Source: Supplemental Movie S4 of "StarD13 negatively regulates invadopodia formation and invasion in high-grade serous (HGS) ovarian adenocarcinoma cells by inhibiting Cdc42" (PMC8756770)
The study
The authors use siRNA knock-down, fixed-cell staining and live FRET imaging in human ovarian cancer cell lines to test what StarD13, previously described as a GAP for RhoA and Cdc42, does in cell motility, invasion and invadopodia (actin-rich protrusions that degrade matrix).

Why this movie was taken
It is the control (Luciferase siRNA) in a set of Cdc42 biosensor movies comparing control and StarD13-depleted cells. A SKOV-3 cell expressing a Cdc42 FRET biosensor is imaged with a 63X objective. The display is the FRET ratio (FRET image divided by CFP donor image) in pseudocolour, masked to black outside the cell. No colour bar is visible; warmer colours are presumed to mean a higher ratio, i.e. more active Cdc42. The large left panel is the cell; the small upper-right panel is a magnified area of it. The authors treat small dots in such images as potential invadopodia. Printed clock 00:00:00 to 00:01:10 (read as h:min:s), 8 frames, so about 10 s apart. No scale bar visible.

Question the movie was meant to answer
Where in a control cell is Cdc42 active, and how does its activity in small dots behave over time?

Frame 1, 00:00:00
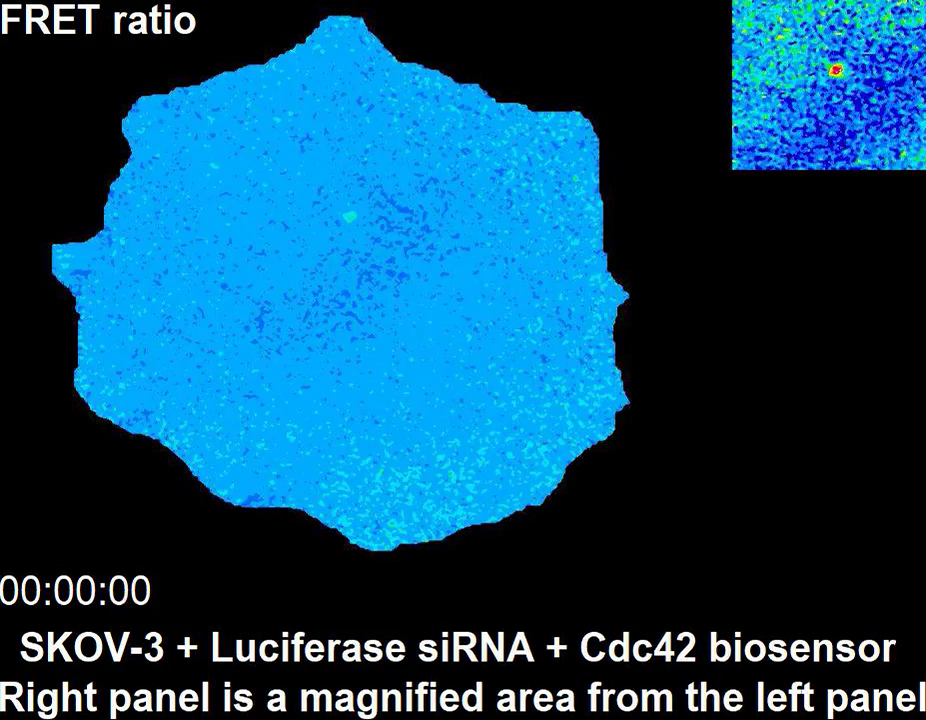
This SKOV-3 ovarian cancer cell still has its StarD13, so it shows how Cdc42 behaves when the proposed GAP is present. Cdc42 is a membrane-associated switch: GEFs load it with GTP, and GAPs speed GTP hydrolysis and turn it off. In other work, GTP-Cdc42 activates N-WASP and, through it, Arp2/3, which builds the branched actin of an invadopodium core (PMC5609757). The biosensor's FRET/CFP ratio should rise where Cdc42 is active, and the movie asks whether such activity persists or switches off at small sites.

At the start, the cell is broadly spread, with blunt corners separated by concave edges, probably where adhesions hold the margin against contractile tension. Cdc42 activity looks low and fairly even, slightly higher toward parts of the periphery and lowest in a central patch. That weak gradient could reflect more activation at thin, membrane-rich edges, but cell thickness and noise in the ratio could contribute.

The exception is one compact dot in the cell's interior, beside the low-ratio patch, where Cdc42 appears locally active. The rise is modest, about one display band above its surroundings. The dot looks far stronger in the side panel, but that panel's speckle does not match the cell at this moment, so it cannot show how active the site is now. It may be an invadopodium, but a vesicle or sensor aggregate is possible: no actin, cortactin or matrix degradation is shown, and one frame cannot reveal its dynamics.

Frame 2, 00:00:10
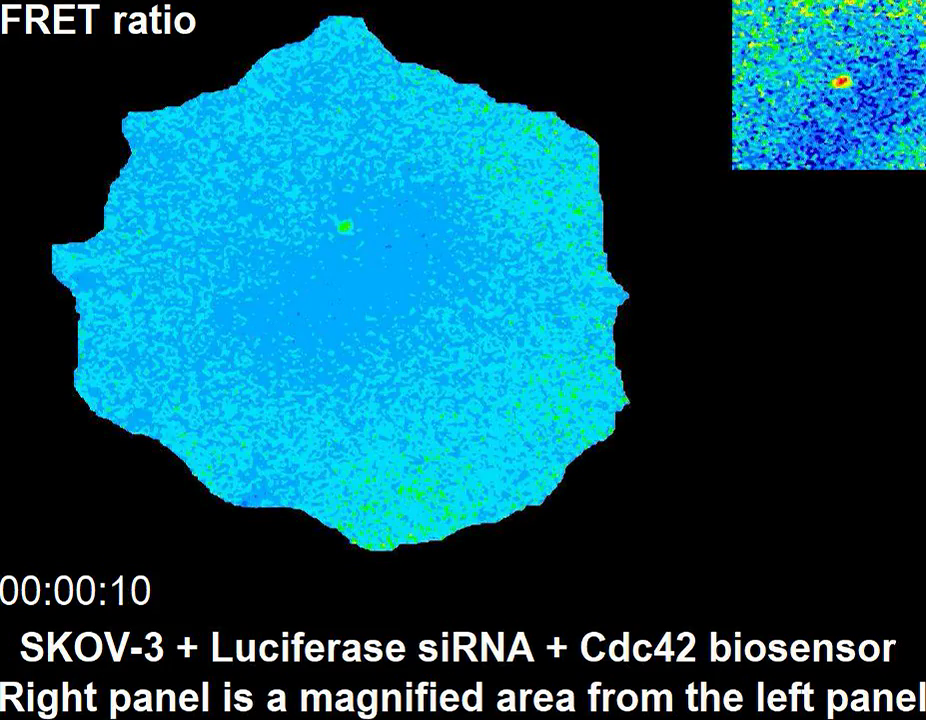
Cdc42 activity at the interior dot climbs over this 10 s: the site rises by about a full display band while the cytoplasm just around it rises by only about a quarter of one. The local contrast therefore grows, which fits GEF loading outpacing GTP hydrolysis at this spot. A vesicle or other sensor-rich structure coming into better register between the FRET and CFP images could also do it. The strong dot in the side panel that accompanied the previous time point belongs to this moment, and on its finer scale the core is near the top of the range.

The ratio also rises over nearly the whole cell, while the central low region remains and the periphery stays higher, especially along two broad stretches of margin on the right and lower sides. A cell-wide increase in GTP-Cdc42 is possible, but so rapid and uniform a shift could equally come from focus, illumination or bleaching.

The dot has moved by about 2% of the cell's width. A moving vesicle would do this readily; an invadopodium anchored to matrix would be expected to stay more still. Most of the margin holds its shape, giving no clear sign of coordinated protrusion; small corner differences may reflect masking.

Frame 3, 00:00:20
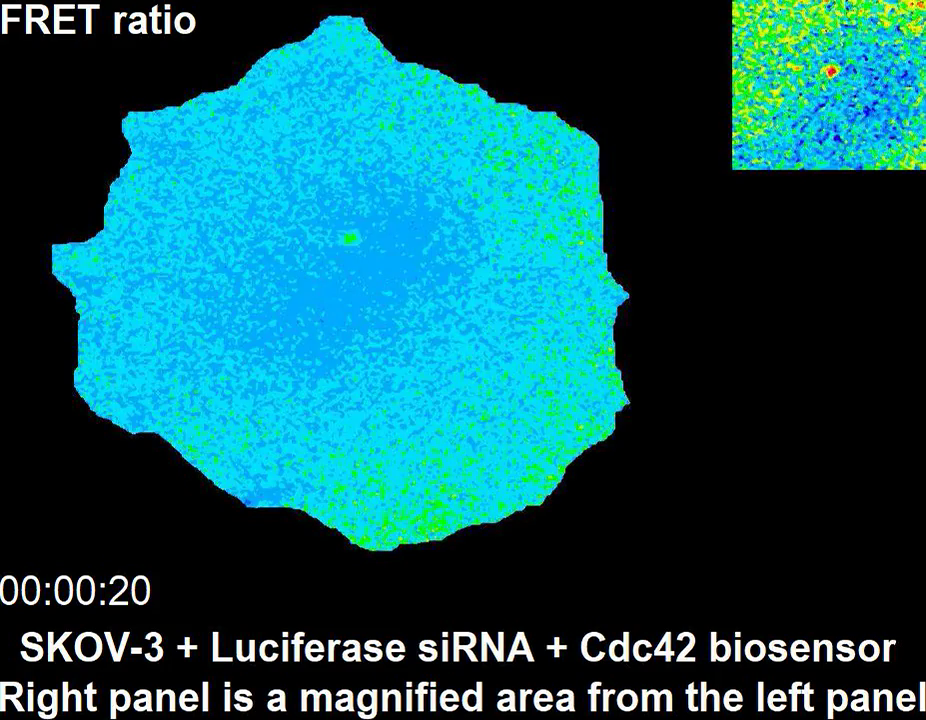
Cdc42 activity at the interior dot holds steady through 20 s. Its core stays in the same ratio band, its size is unchanged and the cytoplasm immediately around it has barely risen, so the site keeps essentially all its contrast. GEF loading and GTP hydrolysis are probably in balance here, with no sign yet of a GAP-driven switch-off. On the side panel's finer scale, the view of this moment appeared with the previous time point and shows a slightly elongated dot, still far above its surroundings.

The cell-wide rise continues at a slower pace: higher-ratio speckle thickens along the same two stretches of margin and the central low region contracts. Cdc42 may be activating further at the periphery, but a second stepwise rise almost everywhere strengthens the case for a ratio drift, such as bleaching or focus.

The dot moves again by about 2% of the cell's width, now toward the low region, while the margin stays nearly static. That makes true local movement likely and fits a motile vesicle better than a fixed invadopodium. The higher peripheral ratio isn't accompanied by visible protrusion.

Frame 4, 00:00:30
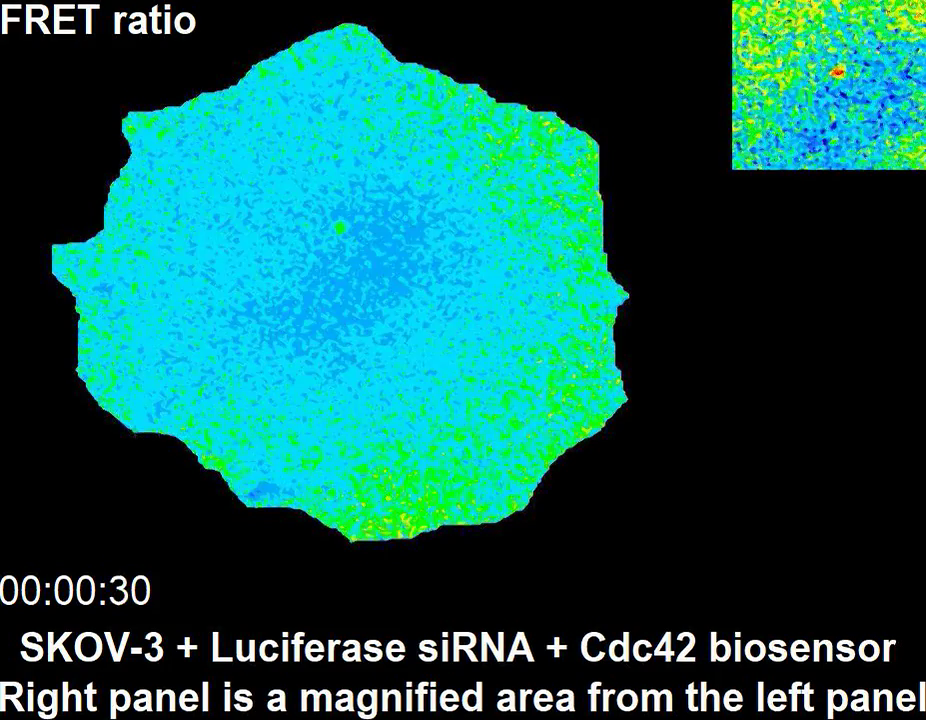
Cdc42 still appears active at the interior dot after 30 s, but the site stands out less because its surroundings have risen. The dot stays in the same coarse band at nearly the same size while the nearby cytoplasm climbs by about half a band. The finer-scale view of this moment, shown with the previous time point, agrees: the core remains near the top of the range and the background around it is higher. The lost contrast therefore doesn't show that local GTP-Cdc42 is falling; a dot near the top of its display range cannot reveal a further rise.

The ratio climbs again nearly everywhere: the central low region breaks up and the peripheral zones widen, most strongly along the right and lower margins. A uniform upward shift would make these already higher zones cross the display threshold first, so their spread alone doesn't show new Cdc42 activation there.

The dot steps back away from the low region, so its movement looks like wandering, as a vesicle might do, and not steady transport. The top and lower margins sit slightly further inward while the sides hold. This could be small local retraction or a changed mask; it isn't protrusion.

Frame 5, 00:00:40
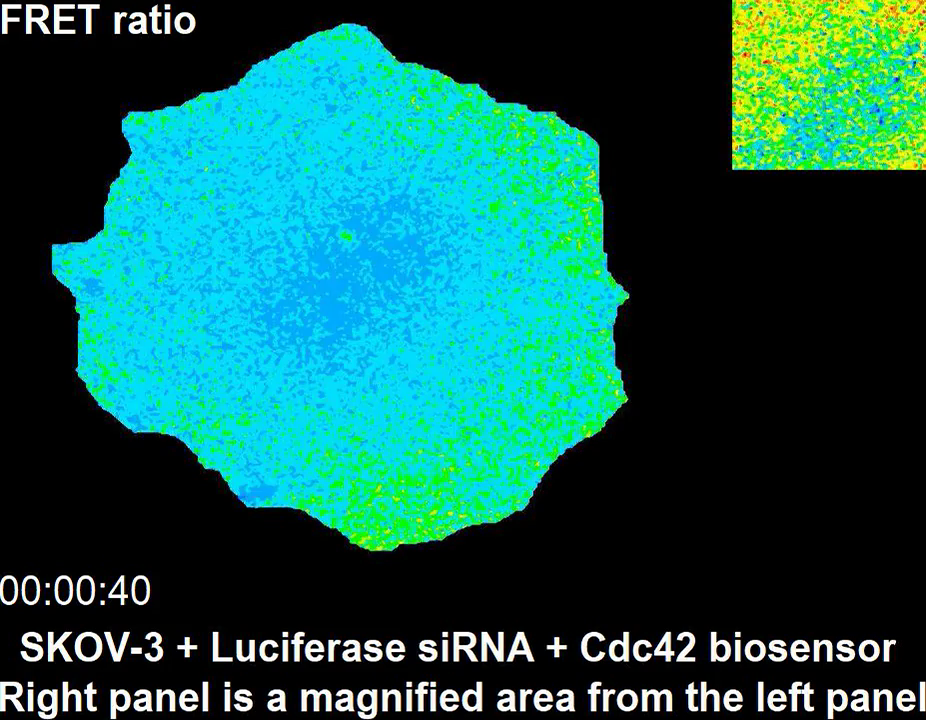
Cdc42 activity at the interior dot persists at 40 s: the site is somewhat smaller and less regular but its core is still mostly in the same high-ratio band. A small dip in the balance between GEF loading and GTP hydrolysis would do this, as would a slight focus change or noise in so small a site, so it doesn't amount to a switch-off. The side panel shows no dot, but its speckle does not match the cell at this moment, so it is not evidence of loss here.

The cell-wide rise has stalled: the central low region fills in again and the left side dips slightly, while the right and lower periphery stay higher. That weakens the case for steady donor bleaching; focus or illumination fluctuation fits better.

The dot has moved back toward the low region by a little under 2% of the cell's width, continuing its back-and-forth wandering. The lower margin moves slightly outward, reversing its earlier inward shift and regaining almost the same outline, so this edge change is more likely masking than sustained retraction.

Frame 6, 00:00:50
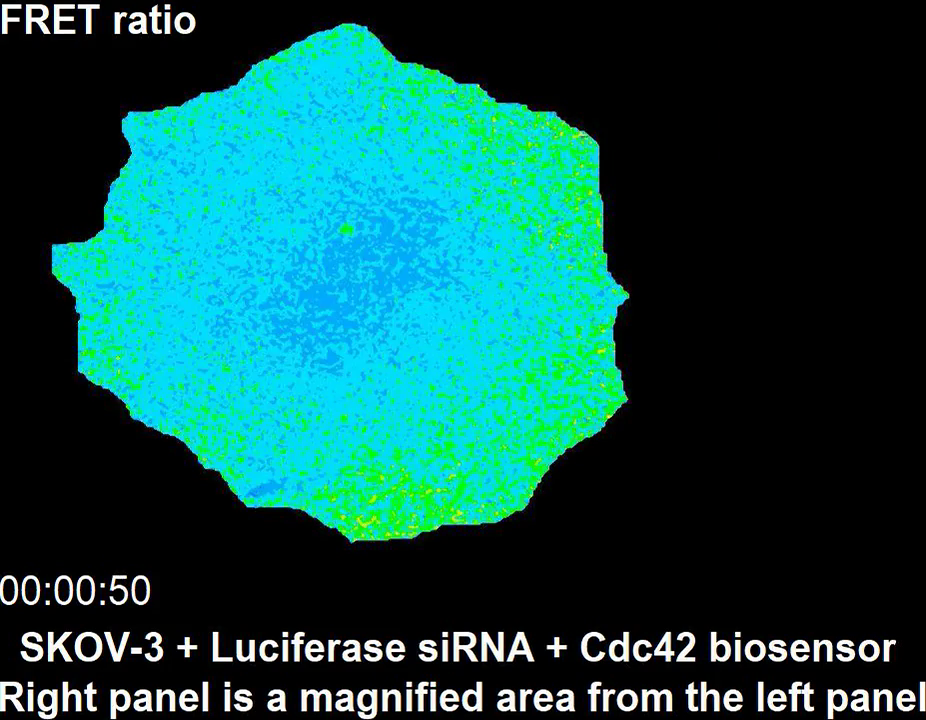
Cdc42 activity at the interior site continues at 50 s: the cell shows a compact, rounded dot next to the low region, slightly fuller than 10 s ago and a little further from that region. The finer-scale view of this moment, which was displayed with the 30 s image, also shows a clear dot, with a core slightly less intense than in the earlier finer-scale views and a raised background. The site has therefore stayed active for at least 50 s in this control cell, with only small swings, so GTP hydrolysis has not yet overtaken GEF loading there. A sensor-rich vesicle moving slightly in and out of focus fits equally well.

Elsewhere, the peripheral-high, central-low pattern persists, with a slightly higher ratio along the left and lower-left margin. That reverses the previous dip, consistent with fluctuation. The lower margin moves inward again while the other edges mostly hold. It is flickering, through small edge movements or masking, without sustained protrusion.

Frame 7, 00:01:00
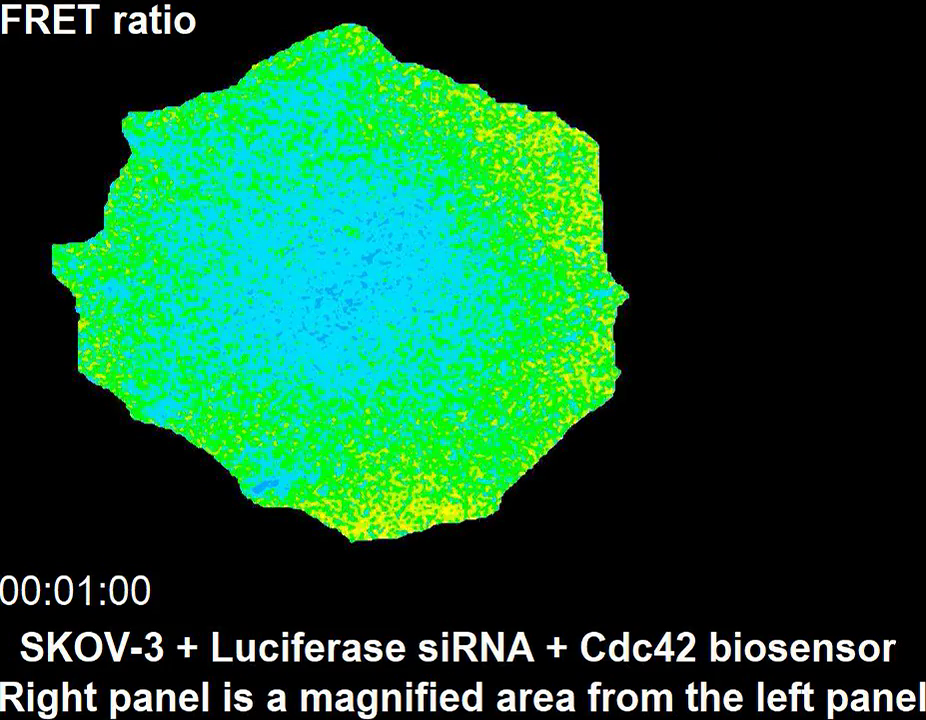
Cdc42 activity at the interior dot becomes hard to separate from its surroundings: a broken patch remains close to the same place, still in the same ratio band, while the cytoplasm around it has risen by about half a band. Similar but smaller patches now appear elsewhere in the cell's centre. The site is being submerged in a higher background at least as much as it is fading, so local GTP hydrolysis isn't demonstrated. Its broken shape could mark the start of a loss, but noise or a focus change can't be excluded.

The whole cell makes its largest ratio jump so far. Centre and edge rise together, by roughly half to three-quarters of a display band, and the peripheral-high gradient remains; this resembles a measurement shift more than new activation at selected edges, though global Cdc42 activation remains possible.

The lower-right margin moves inward and straightens between its corners while most other edges hold. Released adhesions pulled in by actomyosin tension probably explain this, unless the mask changed. High Cdc42 ratio there isn't accompanied by protrusion.

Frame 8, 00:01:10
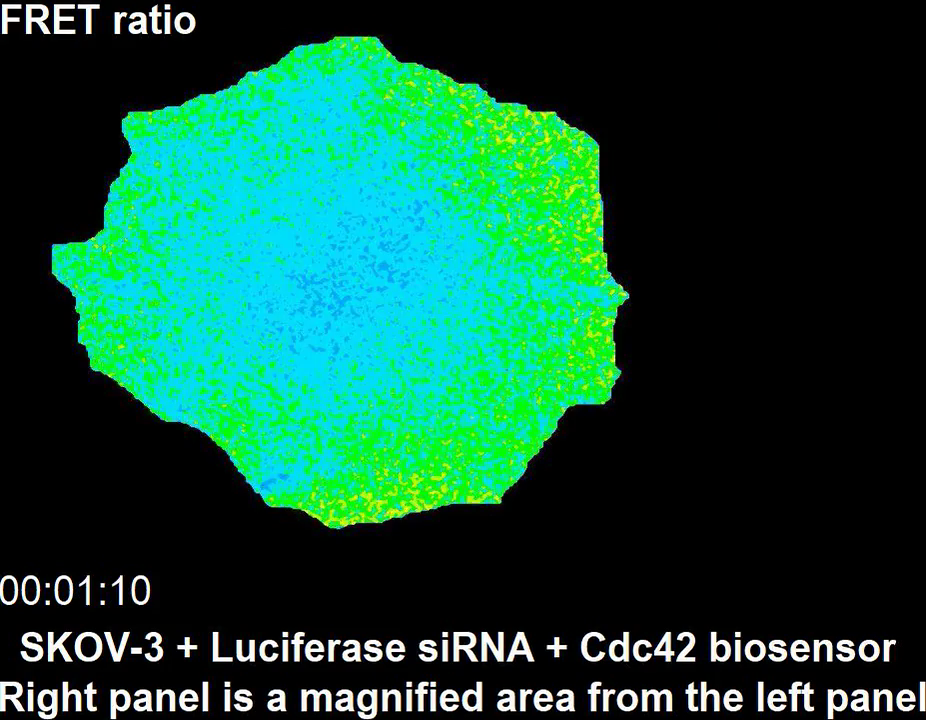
Cdc42 activity at the interior dot can no longer be told from its surroundings. The nearby cytoplasm is about as high as 10 s ago, so a dot holding its earlier ratio should still show; the finer-scale view of this moment, displayed earlier with the 40 s image, has no dot either. The high-ratio site has therefore gone within about 10–20 s after at least 50 s of activity. GTP hydrolysis outpacing GEF reloading, possibly with help from StarD13, would do this, as would a vesicle or invadopodium leaving focus. This is the last frame, so lasting switch-off is unproven.

The cell-wide ratio drops back, undoing about a third of the last jump, while the peripheral-high, central-low gradient survives. That argues against a steadily growing global activation and supports measurement fluctuation; the gradient is the steadier result, though cell thickness may contribute.

The cell's upper, lower and lower-left margins shift inward, and a notch deepens beside a retained corner at the lower right. Contractile retraction between remaining adhesions probably explains this, although a tighter mask could exaggerate it. Higher peripheral Cdc42 activity has still not produced sustained protrusion.

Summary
Cdc42 is a membrane switch: GEFs load it with GTP and GAPs, proposed to include StarD13, stimulate hydrolysis. In other work, GTP-Cdc42 drives N-WASP and Arp2/3 to build invadopodial actin (PMC5609757). In this StarD13-containing SKOV-3 cell, one interior dot is only modestly raised at 0 s, becomes strongly active by 10 s, and stays in the same high-ratio band through 50 s with only a slight dip in size at 40 s. It is a broken patch in a higher background at 60 s and is gone at 70 s. Local Cdc42 inactivation could explain the loss, as could a vesicle or invadopodium leaving focus.

The side panel is out of step with the cell: its five images match the cell at 10, 20, 30, 50 and 70 s, at the same size on a finer scale. Its dotless image at 40 s is therefore the 70 s state.

The cell keeps a peripheral-high, central-low ratio pattern throughout. Its overall ratio rises to 30 s, stalls at 40 s, jumps at 60 s and partly falls at 70 s, which suggests measurement fluctuation on top of any real activation. The margin shows no sustained protrusion; by 70 s its top, bottom and lower corners sit inward, probably through contraction between adhesions.

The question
Partly answered. Cdc42 activity appears highest along the right and lower periphery and lowest centrally, though ratio imaging can create false gradients at thin edges (PMC8418531). It is locally raised in one interior dot, strongest over its surroundings at 10 and 20 s, which lasts about a minute and disappears by 70 s. That fits transient Cdc42 activity, but the loss comes in the last frame, so lasting switch-off isn't shown. In the StarD13-depleted companion cell (Movie S6), about nine dots appear and some are still visible at 120 s; with one cell each, this comparison is only suggestive. In A549 lung cancer cells, StarD13 was reported absent from invadopodia (PMC7487901), so any effect on such a site might be indirect. With a drifting ratio and no actin or degradation marker, the dot cannot be identified as an invadopodium.

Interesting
1. The dot wanders back and forth by about 1–2.5% of the cell's width every 10 s. In the companion CFP/YFP recording of apparently the same cell (Movie S3), it coincides with one of several bright CFP puncta, whose CFP signal falls about threefold between 40 and 50 s while another punctum stays sharp. Simple inactivation should not dim the donor, so sensor leaving the focal plane or dispersing is a good candidate, perhaps on an endosome or Golgi-derived carrier; Cdc42 is known on such membranes (PMC6646525). Confidence is moderate. Faster imaging with membrane, cortactin and Tks5 markers would test it.

2. A small low-ratio patch lies beside the lower-left corner in every frame, faintly at 10 s, within an otherwise high-ratio periphery. Its recurrence is fairly sure; its meaning is a guess. Cdc42 might be kept inactive near an adhesion or retracting edge, or thickness might lower the ratio. A paxillin marker and a non-responsive sensor could test this.

3. The margin retracts although peripheral Cdc42 activity appears high. In Movie S3, bright structures near the top, left and right edges all move inward steadily, by about 3–5% of the cell's width in 70 s, so contraction is probably real and not only masking. Rho-driven contractility may override Cdc42-driven protrusion, but that cause is a guess. Membrane labelling, paired RhoA sensing and ROCK inhibition would help.

